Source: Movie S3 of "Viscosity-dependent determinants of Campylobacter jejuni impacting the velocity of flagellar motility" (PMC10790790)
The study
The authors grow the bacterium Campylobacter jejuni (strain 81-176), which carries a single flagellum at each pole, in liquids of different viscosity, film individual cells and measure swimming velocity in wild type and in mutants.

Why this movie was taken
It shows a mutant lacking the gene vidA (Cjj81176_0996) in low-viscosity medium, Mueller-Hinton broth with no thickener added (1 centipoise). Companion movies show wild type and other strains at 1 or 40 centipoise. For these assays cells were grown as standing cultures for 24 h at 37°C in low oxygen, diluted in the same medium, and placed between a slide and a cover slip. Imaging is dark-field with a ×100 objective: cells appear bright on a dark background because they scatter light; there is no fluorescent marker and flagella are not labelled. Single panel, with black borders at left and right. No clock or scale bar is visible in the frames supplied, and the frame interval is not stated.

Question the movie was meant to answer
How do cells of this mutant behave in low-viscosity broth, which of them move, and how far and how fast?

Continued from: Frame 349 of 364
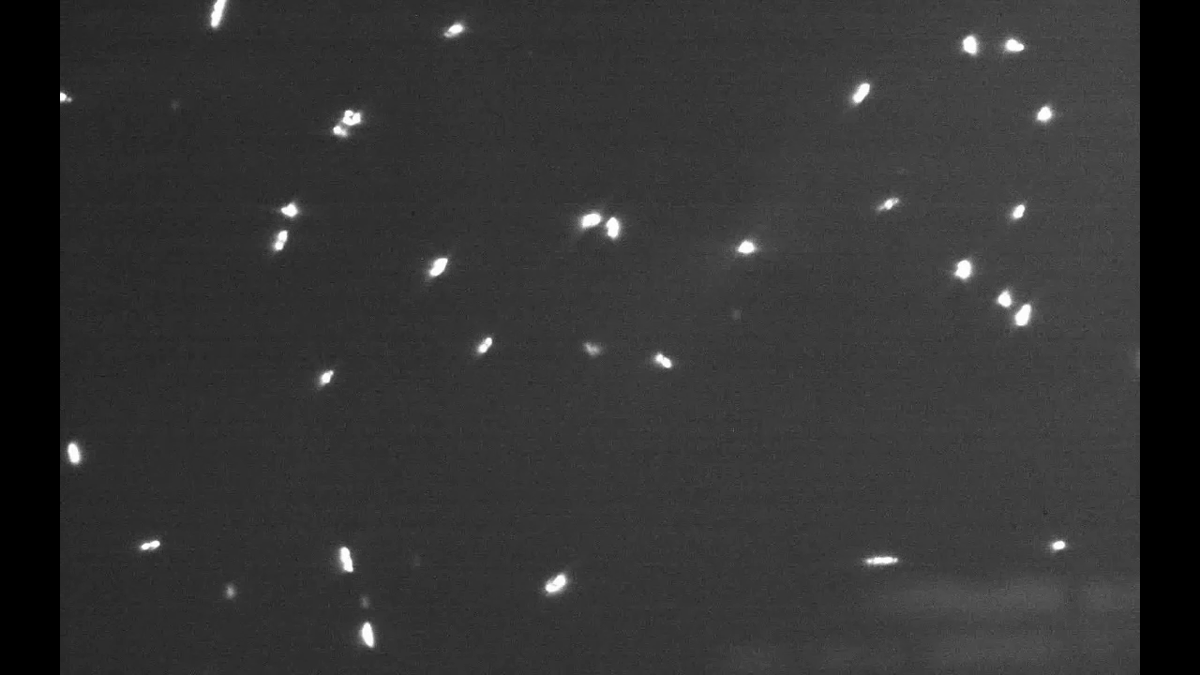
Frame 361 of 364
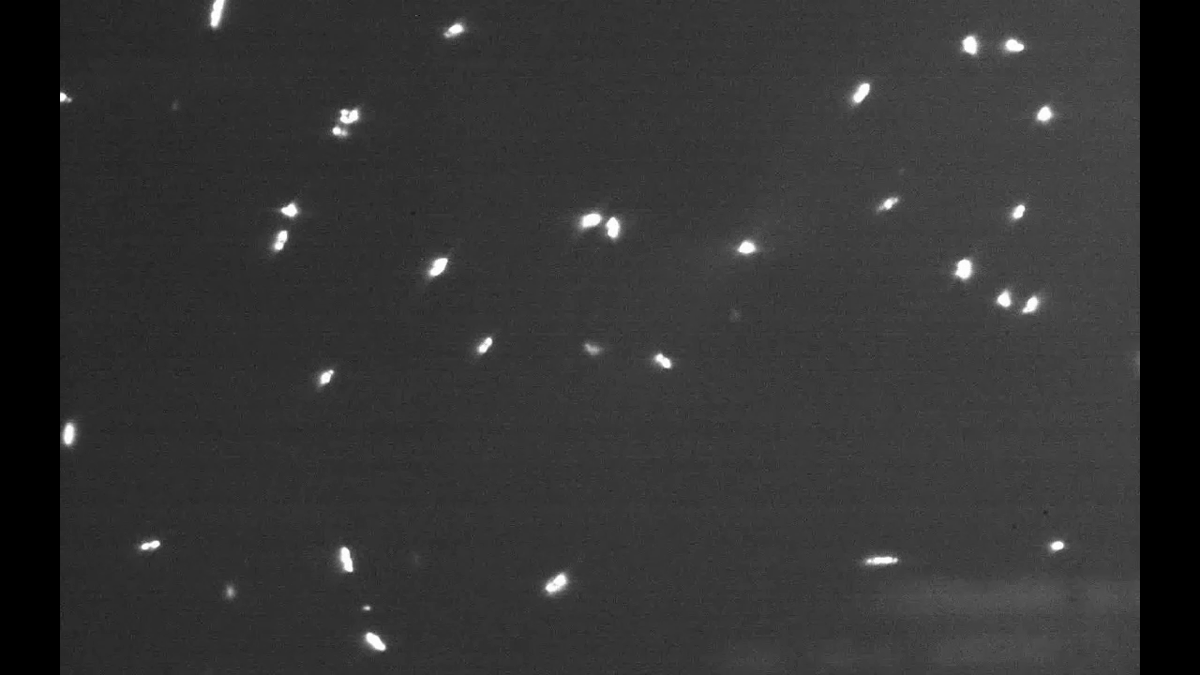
The lower-left *vidA* mutant rod makes headway again, so frame 349's idea that it had stopped on the glass is unlikely. After a brief pause it swings from a slight lean to upright and climbs a little under one body length in small, even steps, now nearly along its axis. Slow flagellar thrust would do this, but the free body at the right also rises by about half its length while rocking between steep and diagonal, so weak current plus Brownian turning still fits.

The tethered rod near the bottom instead sinks slightly and tips from steep to diagonal. Its companion sharpens as it comes into the focal plane and swings sideways and partly back, staying just over one rod length from the rod's centre, so the link still holds.

Lobes in the upper-left cluster rearrange; most other cells stay fixed. Across the movie, travel is confined to a few cells, and only the one that ran in before frame 181 moved fast and straight. Most others are probably stuck, so their stillness alone cannot show that losing *vidA* stops the motors.

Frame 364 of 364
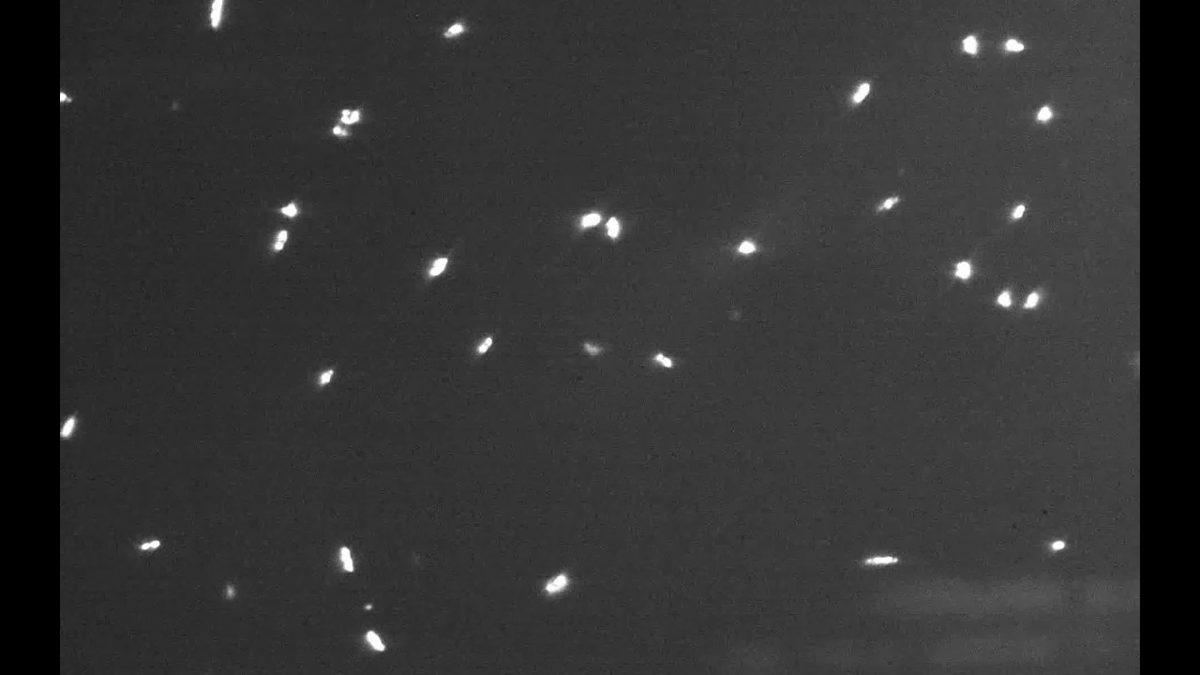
The lower-left *vidA* mutant rod is still most simply explained as carried by weak flow while Brownian motion turns it. It begins to lean away from upright with almost no travel, then climbs by about a quarter of its length as the lean increases. Its course stays upward rather than following its tilted axis, so the brief alignment I noted at frame 361 did not last and gives little support to polar thrust. The free body at the right also edges upward and steepens slightly, consistent with a shared weak current, although feeble motors cannot be excluded over so short an interval.

The tethered rod near the bottom steepens slightly in place, its companion barely shifts, and the thick rod at the right changes tilt a little. The other cells hold position and angle, probably on the glass, so the movie ends without a sustained swimming run.

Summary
*Campylobacter jejuni* normally swims by rotating a flagellum at each pole, and thrust should carry the cell along its axis. In this *vidA* mutant, most of about thirty cells keep their place from frame 1 to 364. They are probably stuck to the glass, although several pivot.

A few cells are mobile. A free rod enters at the right around frames 47–77 and tumbles. A second runs in and joins it by frame 109, and they leave together by frame 124. A single cell returns near frame 149 and runs about five body lengths by frame 175, straight and along its axis. It then slows several-fold, sinks and, after frame 254, rises about three body lengths while rocking. A rod entering at the lower left by frame 254 travels roughly eight body lengths by frame 364, in small steps, often at an angle to its axis. A rod near the bottom jumps and swings throughout but never leaves one anchor point. The run is probably flagellar; weak flow plus Brownian turning explains most other travel, with feeble thrust possible. Time is given in frames only.

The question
Largely. Nearly all cells go nowhere: over twelve distinct images about 93% of detected cells hold position, against about 15% in the companion wild-type movie at 1 centipoise, and about 5% both in the same mutant at 40 centipoise and in the *vidA vidB* mutant at 1 centipoise. The defect is therefore severe but conditional: the mutant has flagella that work in thick medium. This fits the model in which VidB holds back the motor at low viscosity and VidA counteracts it (PMC12445086). The best motor-driven movements here are the run at frames 149–175 and the entry at frame 109; the lower-left rod is uncertain. If both were filmed at the same rate, the run is as fast as swimmers in the *vidA vidB* movie, so a rare cell may escape the block. Absolute speed cannot be given without a scale or frame interval.

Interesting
1. Most cells hold both position and angle (compare frames 1 and 364). Non-motile cells may simply settle and stick, or losing *vidA* might increase adhesion. The few fixed cells in the *vidA vidB* movie, in the same thin broth, favour the first; I am confident they are held, moderately so about why. Counting attached cells on plain and passivated glass would test this.

2. The rod near the bottom keeps a tiny companion within about one and a quarter rod lengths in every frame where both can be followed, and while the rod pivots about its middle the companion sweeps with it. A physical link is likely; whether it is a minicell, a fragment or a particle on a flagellum is unknown. The rod also snaps between two positions, which a turning flagellum or a thermal kick on an elastic tether could cause. Flagellar and DNA stains with faster imaging would distinguish these.

3. Two free cells met and left together (frames 109–124), and a body the size of one of them returned alone. Tangled flagella or sticky surfaces could couple them briefly, as could shared flow; confidence is moderate that they moved together, low for the cause. Labelled flagella, tracer beads and a motor-poisoned control would separate thrust, adhesion and flow.

